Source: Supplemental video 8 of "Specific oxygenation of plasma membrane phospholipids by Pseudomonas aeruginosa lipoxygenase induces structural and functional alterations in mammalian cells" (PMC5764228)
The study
The authors add purified recombinant lipoxygenase (PA-LOX), an enzyme that oxygenates polyunsaturated fatty acids, to human red blood cells and to cultured human lung epithelial cells (A549). They analyse the membrane lipids and look at how the cells respond.

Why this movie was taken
It is one of eight live recordings of A549 cells, four without enzyme and four with it. This well should be a treated one: pre-confluent cells on a glass-bottom 8-well slide, with 250 µg/ml PA-LOX in 200 µl. Transmitted-light DIC, 20× objective, 488 nm laser; no fluorescent marker, a single panel showing one randomly selected spot. The first image was taken before enzyme addition, then one every 5 min for the first hour and one every 15 min for about 15 h more, so the time step changes during the movie. No clock or scale bar is printed.

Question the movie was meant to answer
How do the shape, integrity and division of A549 cells behave over about 16 h with the enzyme present, for comparison with untreated wells?

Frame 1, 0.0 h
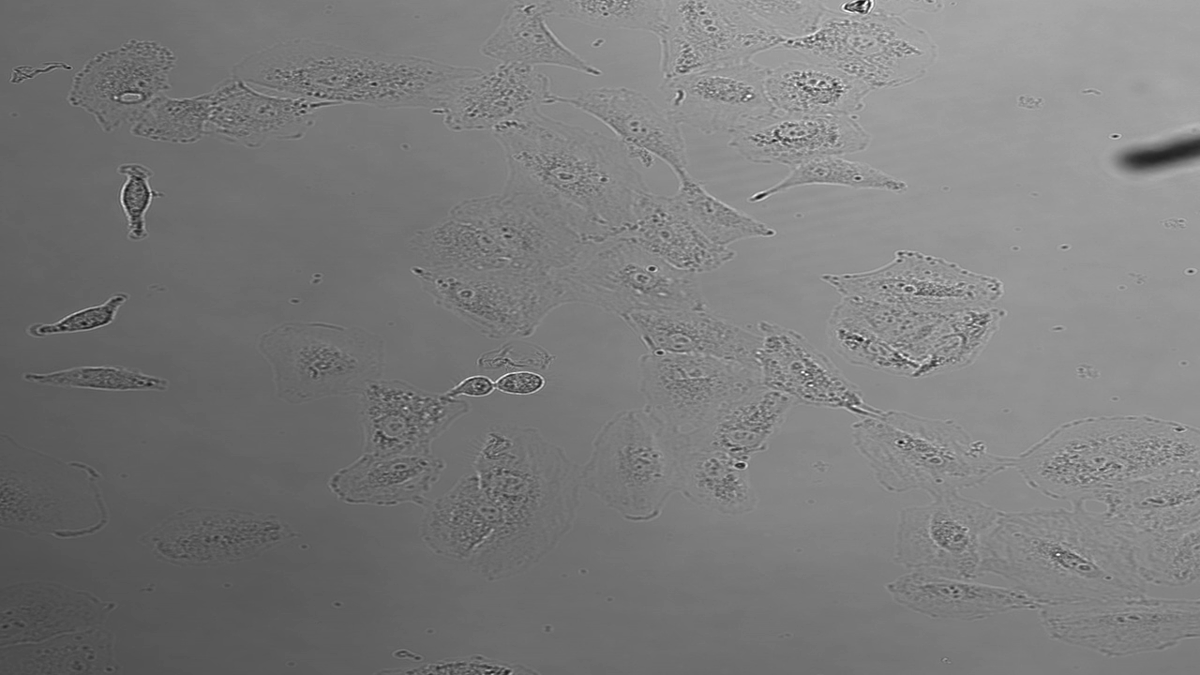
These are A549 cells, a human lung adenocarcinoma line with some features of alveolar type II epithelium. Each cell clings to the glass through adhesions tied to actin, pushes out thin lamellae to spread and crawl, and rounds up to divide. Its plasma membrane keeps ions and water in balance, and the polyunsaturated chains of its phospholipids are the substrate PA-LOX could attack. Adding oxygen to them makes lipid hydroperoxides, which in other work can disturb membrane packing and, if not reduced by enzymes such as GPX4, lead to lethal peroxidation. The experiment asks whether living, repair-capable cells swell, bleb, detach or stop dividing under this load.

This frame should precede the enzyme, so it is the baseline. Most cells look intact and well attached: their margins are thin and broad, nuclei with nucleoli are visible in several, and granules, probably lysosomes, lamellar bodies and mitochondria, crowd around them. Cells form loose islands with open glass to migrate into, and tapered tails suggest that some are already moving. A few narrow, high-contrast cells are less spread. Two compact, refractile cells joined at a narrow neck are probably daughters finishing cytokinesis, suggesting that the culture is proliferating, though one frame cannot prove it.

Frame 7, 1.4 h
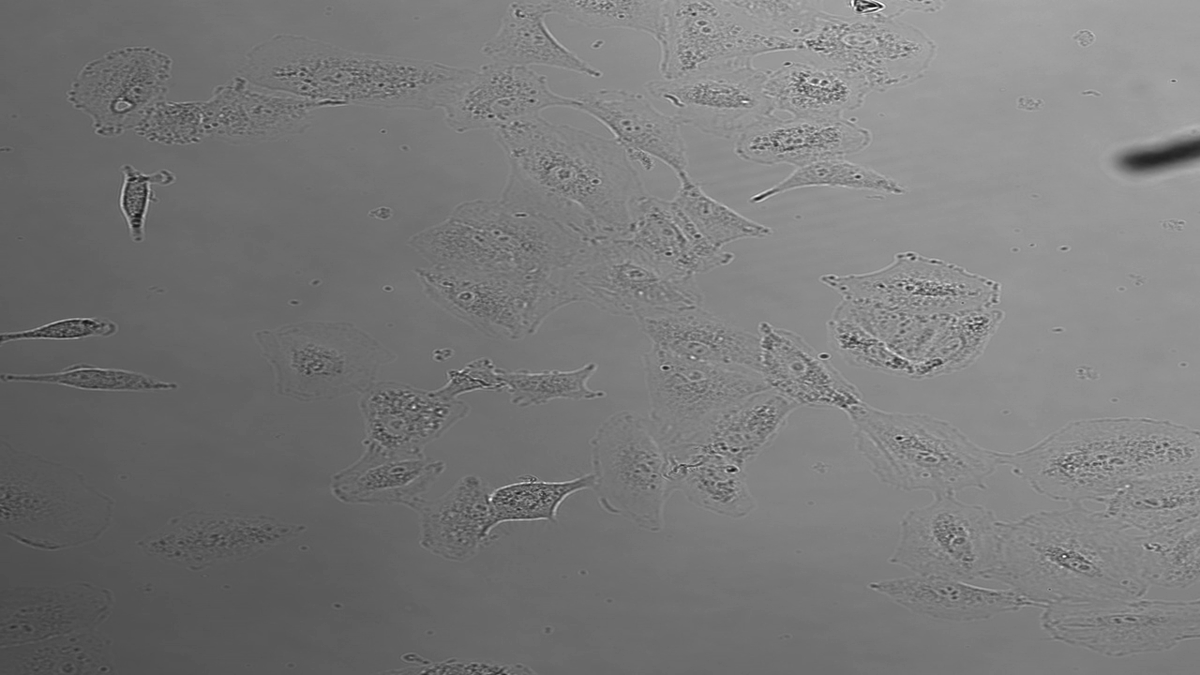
The cells are still remodelling their cytoskeleton and crawling, with no widespread swelling, blebbing or detachment in roughly the enzyme's first half hour. The printed label (1.4 h) assumes even spacing, but the first 14 frames were taken every 5 min, so this frame is at about 0.5 h; these notes use the imaging schedule.

The refractile pair was already flattening in the first frame after baseline and became two flat cells with pointed processes within about 15 min. This strengthens the reading that they were daughters leaving division: after mitosis, cortical tension falls while new adhesions and actin-driven protrusion flatten the cell. It shows recovery from a division begun before treatment, not that new divisions can start.

In the island below them, one broadly spread cell began drawing in its thin lamella within 10 min and became a compact, angular, high-contrast cell with a process reaching its neighbour. Actomyosin contraction with loss of adhesion probably drove this, as in ordinary migration or early mitotic rounding; an enzyme effect is possible, but most neighbours kept their spread shape. To the left, a spindle cell crawled outward, and another narrow cell pushed out a knobbed side protrusion, either exploratory or an isolated bleb.

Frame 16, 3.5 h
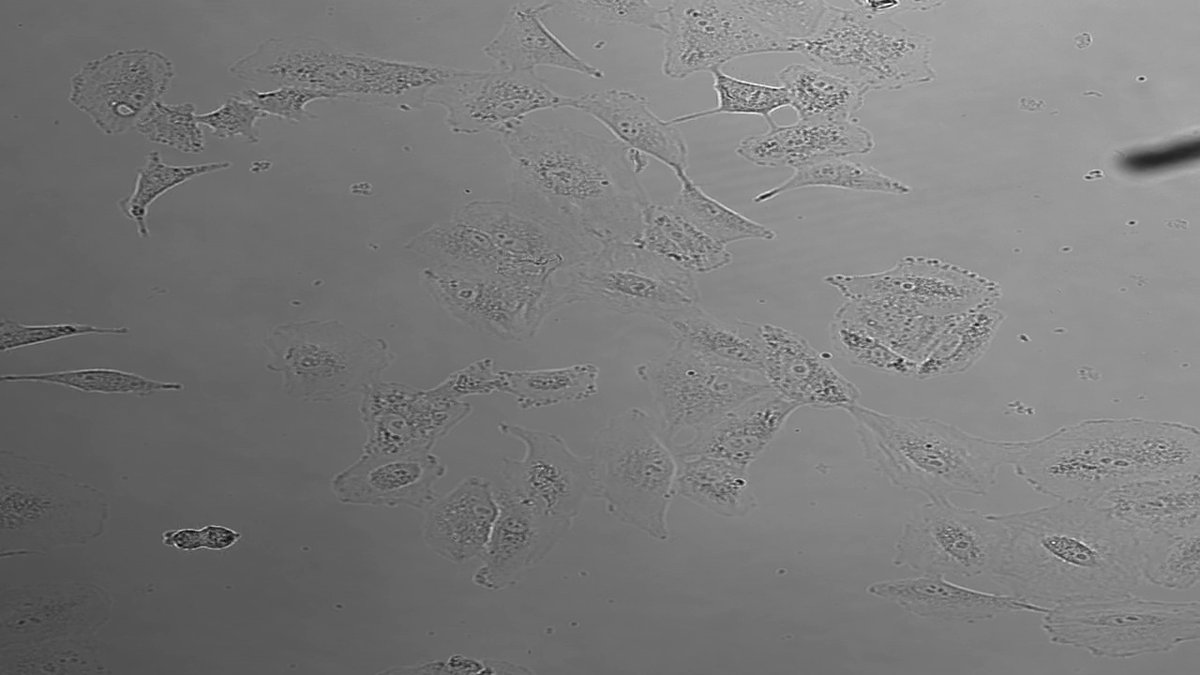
The cells are completing division with the enzyme present, now about 1.5 h by the imaging schedule. The compact, angular cell of the last note became two rounded cells joined at a neck at about 0.6 h, and these had flattened about 15 min later, so its earlier retraction was mitotic rounding rather than enzyme injury. A cell in the upper-left chain then drew in, split by about 1.25 h and is already flattening as two small daughters. The isolated flat spindle cell at lower left thickened, shortened and is now pinched into two lobes, probably by its actomyosin ring.

In the upper island, a spread cell retracted within about half an hour, leaving thin tethers to its neighbours; it may be the next to divide, though contraction for another reason is possible.

PA-LOX has therefore not visibly blocked mitotic shape change, cytokinesis or re-adhesion. G2 lasts about 3.4 to 4 h in other human lines (PMC6423720), so these cells were probably in G2 or entering mitosis at enzyme addition, and new cell-cycle entry remains untested. The narrow cell's knob has grown into a long process, favouring protrusion over a bleb.

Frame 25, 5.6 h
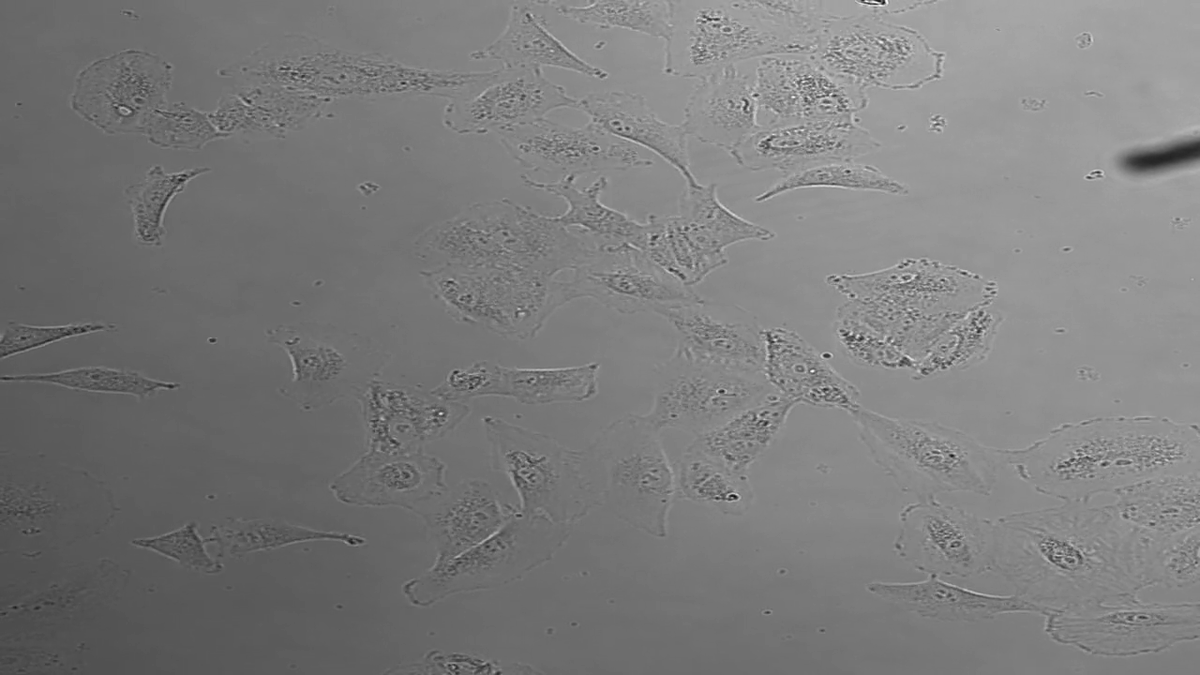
The cells continue to enter and complete mitosis at about 1.5 to 3.8 h of exposure, and the PA-LOX-exposed membrane still tolerates large, rapid shape changes. The retracted cell in the upper island was indeed dividing: by about 1.75 h it was two round cells joined at a neck, and half an hour later these were flattening. Most telling is the broad, flat cell in the central group. Still spread at 1.75 h, it had rounded by 2.25 h, was two daughters by 2.75 h, and these are now flat, one elongated and the other with branched processes. It therefore entered mitosis about 2 h into exposure, so it had probably already replicated its DNA before the enzyme arrived. A cell at the edge of view also contracted and respread, but whether it split could not be seen.

While round, the central cell kept thin tethers to the glass and neighbours, probably retraction fibres, which in other cells guide spindle orientation and respreading (PMC7614879). The pinched lower-left pair also respread, one daughter growing a long process.

The compact island at right, with its beaded margin, barely changed. No cell visibly lyses or detaches.

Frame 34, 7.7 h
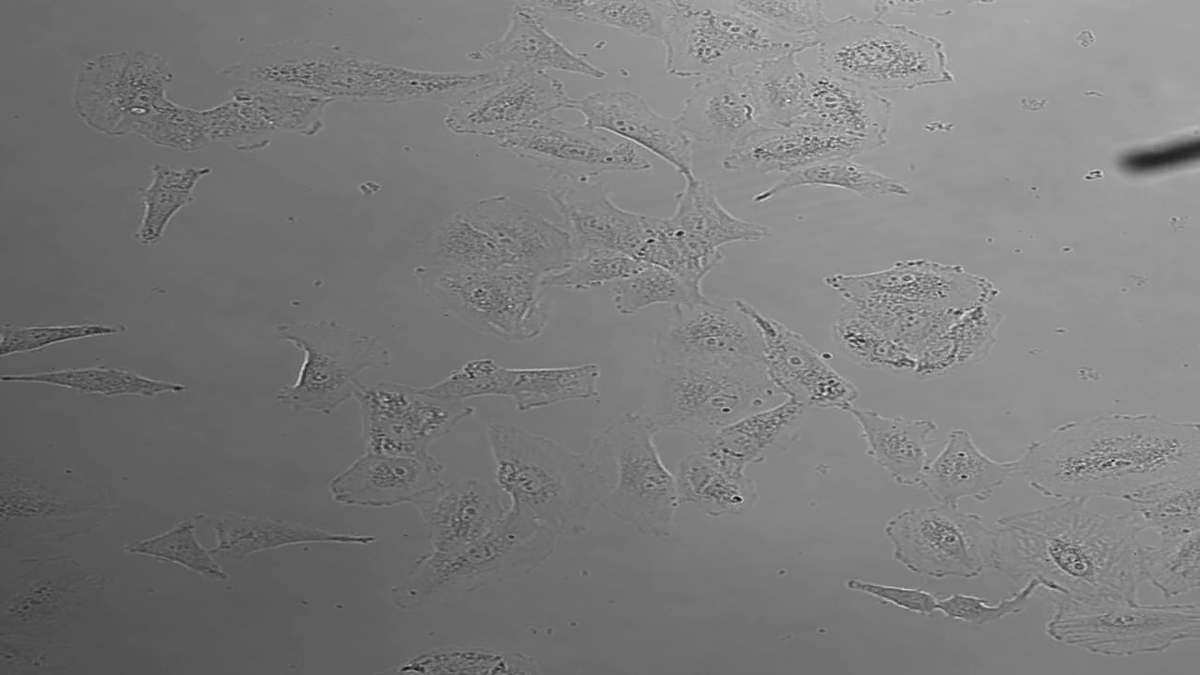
The cells are still entering mitosis 4 to 5 h into exposure, and three divided before the present time of about 6 h. The flat cell bridging the central group and the right-hand island drew in by about 4.25 h, was round at 4.5 h and two daughters at 4.75 h, and these had respread by about 5.25 h. Long tethers held it to both neighbours, so rounding left some attachments in place. A cell in the central group was round at 5.25 h, two compact bodies at 5.5 h and is now two small flat daughters. The spindle cell below the right-hand island also rounded by 5.25 h, leaving small knobs where its tapered ends had been, cleaved at 5.5 h, and is now two elongated daughters still joined.

G2 plus mitosis takes about 4 to 4.5 h in other human lines (PMC6423720), so some of these cells probably finished DNA replication with PA-LOX present; passage from G1 into S remains untested. The cortex evidently still contracts, cleaves and readheres within an hour or so.

The beaded island persists without progressive blebbing, and no cell visibly lyses.

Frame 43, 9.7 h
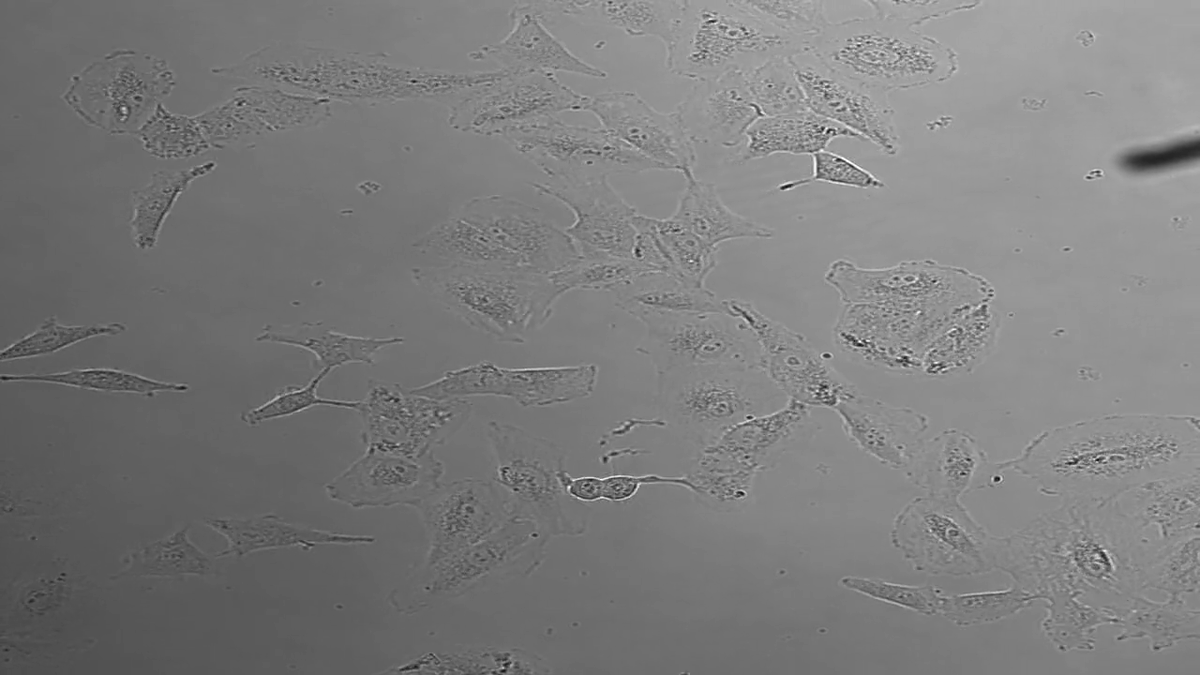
The cells keep cycling about 6 to 8.3 h into exposure, and three divided here. The cell at the left of the central group was compact by about 6.75 h, two round daughters by 7.25 h and flattening by 7.5 h; a flat cell in the lower-right cluster ran the same course one frame later. A broad cell at the base of the central group drew in by about 8 h and is now two rounded daughters joined at a neck. It kept a long tether to its neighbour, and beaded strands on the glass are probably remnants of its retracted edge. The upper spindle cell has abruptly contracted, perhaps for mitosis, and the cell above it is drawing in too.

With typical phase lengths, these cells were probably in S phase at enzyme addition, so they would have finished DNA replication with PA-LOX present.

The island's upper margin is now smoother, further evidence against progressive blebbing. A dark round body drifted through at about 7.25 to 7.5 h, possibly a detached cell from elsewhere; no attached cell visibly lysed.

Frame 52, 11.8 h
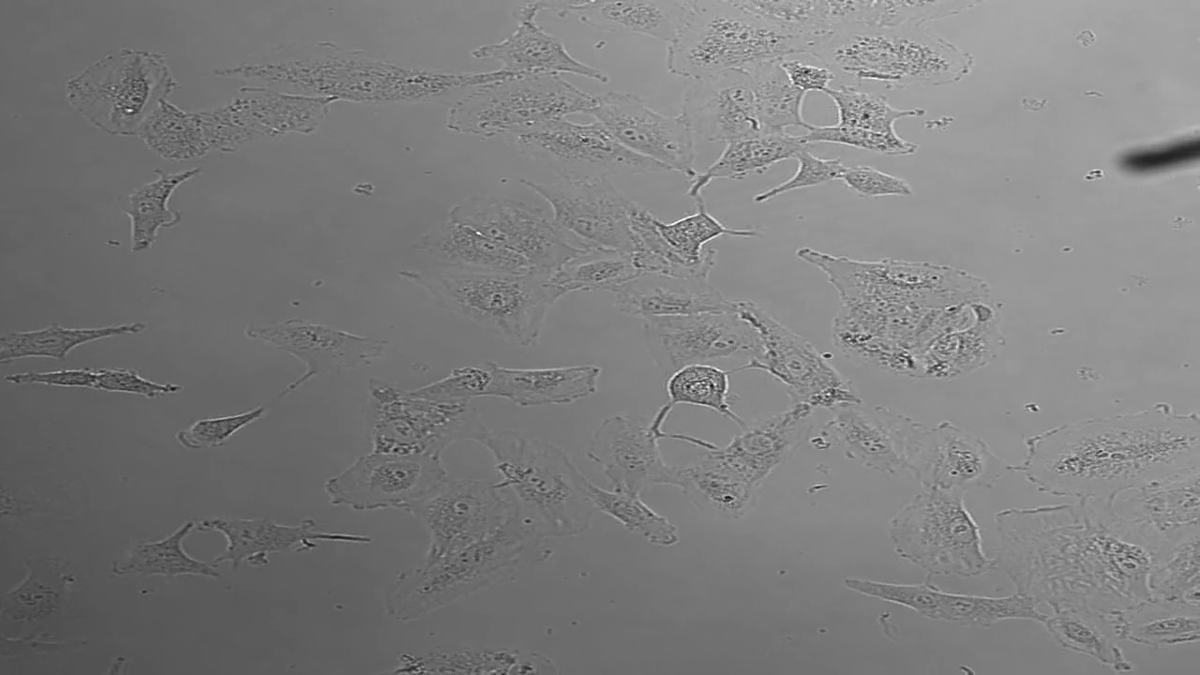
The cells are dividing somewhat more often than in the last few intervals, with four completing division about 8.75 to 10 h into exposure; it is now about 10.5 h. The upper spindle cell's contraction was indeed mitotic: it was round at 8.75 h, two daughters at 9 h and spread by 9.25 h. A neighbour in the upper island was already two round daughters at 8.75 h, and a second followed at 9.75 h; both pairs respread within about half an hour. The far-left spindle cell rounded by 9.75 h, split at 10 h and is now two elongated daughters in line.

A flat central cell began retracting by 9.75 h and remains compact on stout tethers, probably early in mitosis. Another above it has just contracted, for a reason still unclear.

S phase lasts about 7.6 to 10 h in other human lines (PMC6423720), so cells dividing now were probably in the first half or middle of S at enzyme addition, and PA-LOX has not visibly stalled replication. The beaded island extends a lamella at one corner; a smooth, curved edge inside it could be a fold or a gap between cells. No attached cell visibly lyses.

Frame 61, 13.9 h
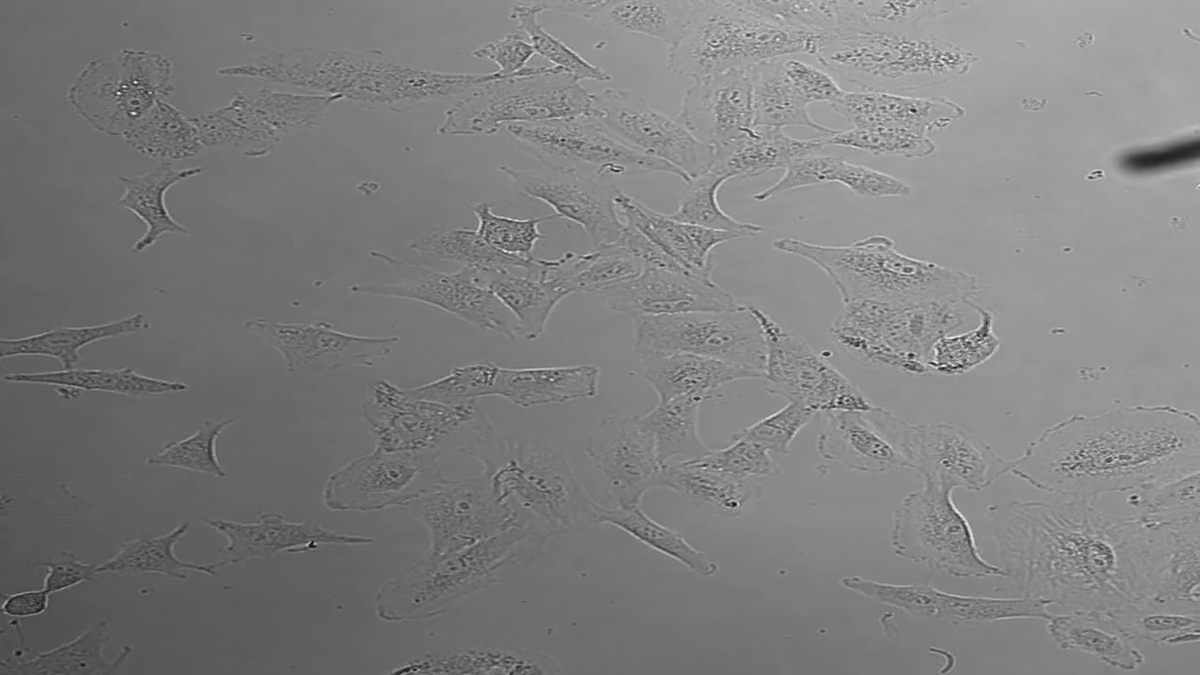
The cells are dividing faster than in any earlier interval: six split between about 10.75 and 12.5 h, and it is now about 12.8 h. The tethered central cell was indeed mitotic, with two round daughters at 10.75 h that were flattening by 11.25 h. The contracted cell whose cause was unclear was two stacked round bodies at 11 h, which respread on either side of a new boundary. The lower neighbour followed at 11.25 h, then a cell at the left of the central group at 11.5 h and one at the top edge at 11.75 h. A lower-left cell rounded by 12.25 h and is now two joined daughters. Another flat cell in the central group has just drawn in from its neighbours to a compact body on tethers, perhaps the next to divide.

With typical S and G2 lengths, some of these cells were probably near the start of S at enzyme addition, so entry into S after treatment is only hinted at.

The small tailed cell released its long tether, contracted and respread without dividing. A cell in the beaded island has just contracted along the curved edge, favouring a gap between cells over a fold. One large flat cell at the upper left, which carried a single bright inclusion from the start, now has several small round ones round its nucleus, perhaps vacuoles or lipid bodies; enzyme, ageing or normal trafficking could explain it. No attached cell visibly lyses.

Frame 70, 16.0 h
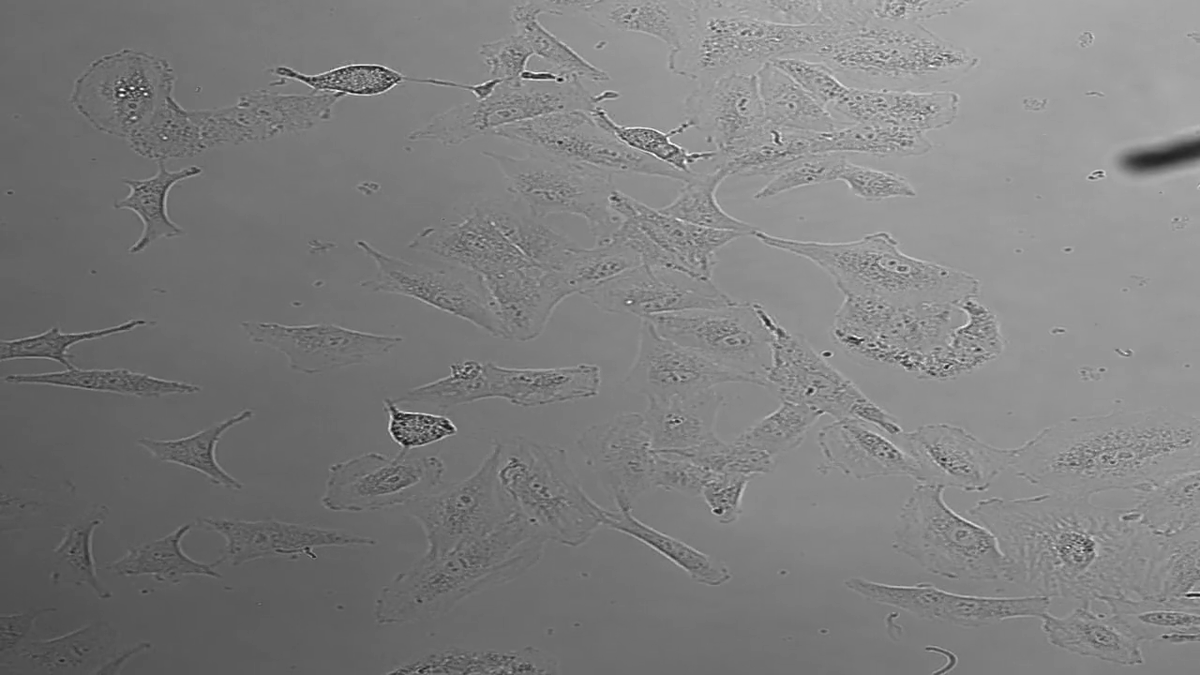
The cells are still dividing and readhering at the end, about 15 h into exposure by the imaging schedule, with three divisions here. The contracted cell in the beaded island was in mitosis: it was round at 13 h and two round daughters at 13.25 h, and by 14.25 h these had respread around a persistent notch, supporting a gap rather than a fold. The contracted flat cell of the central group did the same in step: round at 13 h, two compact bodies at 13.25 h, and flat daughters sharing a straight new border soon after, with beaded strands left where its edge had been. A cell at the base of the central-right cluster drew in at 13.75 h, was two joined daughters at 14.25 h and flat by 14.75 h. The lower-left pair also respread.

Three more cells contracted by 14.75 h, one trailing a long thin tether, probably retraction fibres of early mitosis; no split is visible yet. Counts this small cannot show a slowdown.

With typical phase lengths, these late dividers were probably in early S or late G1 at enzyme addition, so S-phase entry under PA-LOX is plausible but not shown. The bright inclusions in the upper-left flat cell persist and have grown more prominent, though it stays spread. No attached cell visibly lyses. Any lipid peroxidation is probably limited or repaired, but DIC cannot measure it, and subtler effects need the untreated wells.

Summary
The A549 cells kept a working cycle of adhesion, contraction, division and respreading through about 15 h of presumed PA-LOX exposure. Between divisions they lay flat on actin-supported lamellae, and some isolated cells crawled. To divide, a cell drew in its margin and rounded on thin tethers, probably by cortical actomyosin contraction, then cleaved and readhered, usually within an hour or so.

Times here follow the imaging schedule, because the evenly spaced labels overstate early times by up to 2 h and late ones by about 1 h. A pair already dividing at baseline had respread within about 15 min. Three divisions followed by 1.5 h, then two, three, three, four, six and three in successive 2.25 h intervals, 24 in all. With typical phase lengths (PMC6423720), the early dividers were probably in G2 at enzyme addition, most later ones in S, and the latest near the G1/S border. At the end three contracted cells remained, perhaps entering mitosis. No attached cell visibly lysed, and most were still flat and spread.

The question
With the enzyme present, A549 cells kept their spread shape and visible integrity, and they divided throughout. The frames labelled 0.0, 7.7 and 16.0 h show intact, attached cells without widespread swelling or blebbing. Cleavage is caught in the frame labelled 3.5 h and joined daughters at 7.7 h, while the tethered cell at 11.8 h later split. Contraction was mostly mitotic and reversible, so it is not evidence of toxicity. One lasting internal change did appear: a flat upper-left cell gained several bright round inclusions late, of unknown cause.

Gross injury would be recognisable here. In another well of the set, untreated if the file order holds, many cells already carry large clear blebs in the first image and barely move afterwards. Another presumed treated well also contains dividing cells.

The movie answers the question partly. It argues against gross lysis or a general division block, but it cannot show whether PA-LOX slowed division or slightly altered shape until divisions are counted in the untreated wells. Nor can DIC show whether the enzyme was active, whether lipids were oxidised, or whether small membrane leaks occurred. The treated identity of this well is itself only likely.

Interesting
1. Rounded cells kept stout tethers to neighbours and glass (frame labelled 11.8 h). These are probably retraction fibres, which in other cells guide spindle position and respreading (PMC7614879), or retained cell junctions. I am sure of the tethers, less of their role. Labelling actin, integrin β1 and E-cadherin, then cutting tethers by laser, would test whether spindle angle or daughter placement changes.

2. The right-hand island had a beaded margin from the baseline frame. Part of it later smoothed and extended, although beads persist elsewhere at the end. Because it predates the enzyme, it is probably not PA-LOX damage; small retraction fibres, adhesion sites or stable blebs could make it. My confidence in its cause is low. Membrane and paxillin labels, with a myosin inhibitor, could separate these.

3. Ten of the 24 divisions fell at about 8.75 to 12.5 h, yet three came in the first 1.5 h, so an early delay is not supported. Partial synchrony, a growing population or simply chance could explain the cluster. My confidence is low. FUCCI reporters and EdU pulses in many treated, untreated and heat-inactivated-enzyme wells would decide.

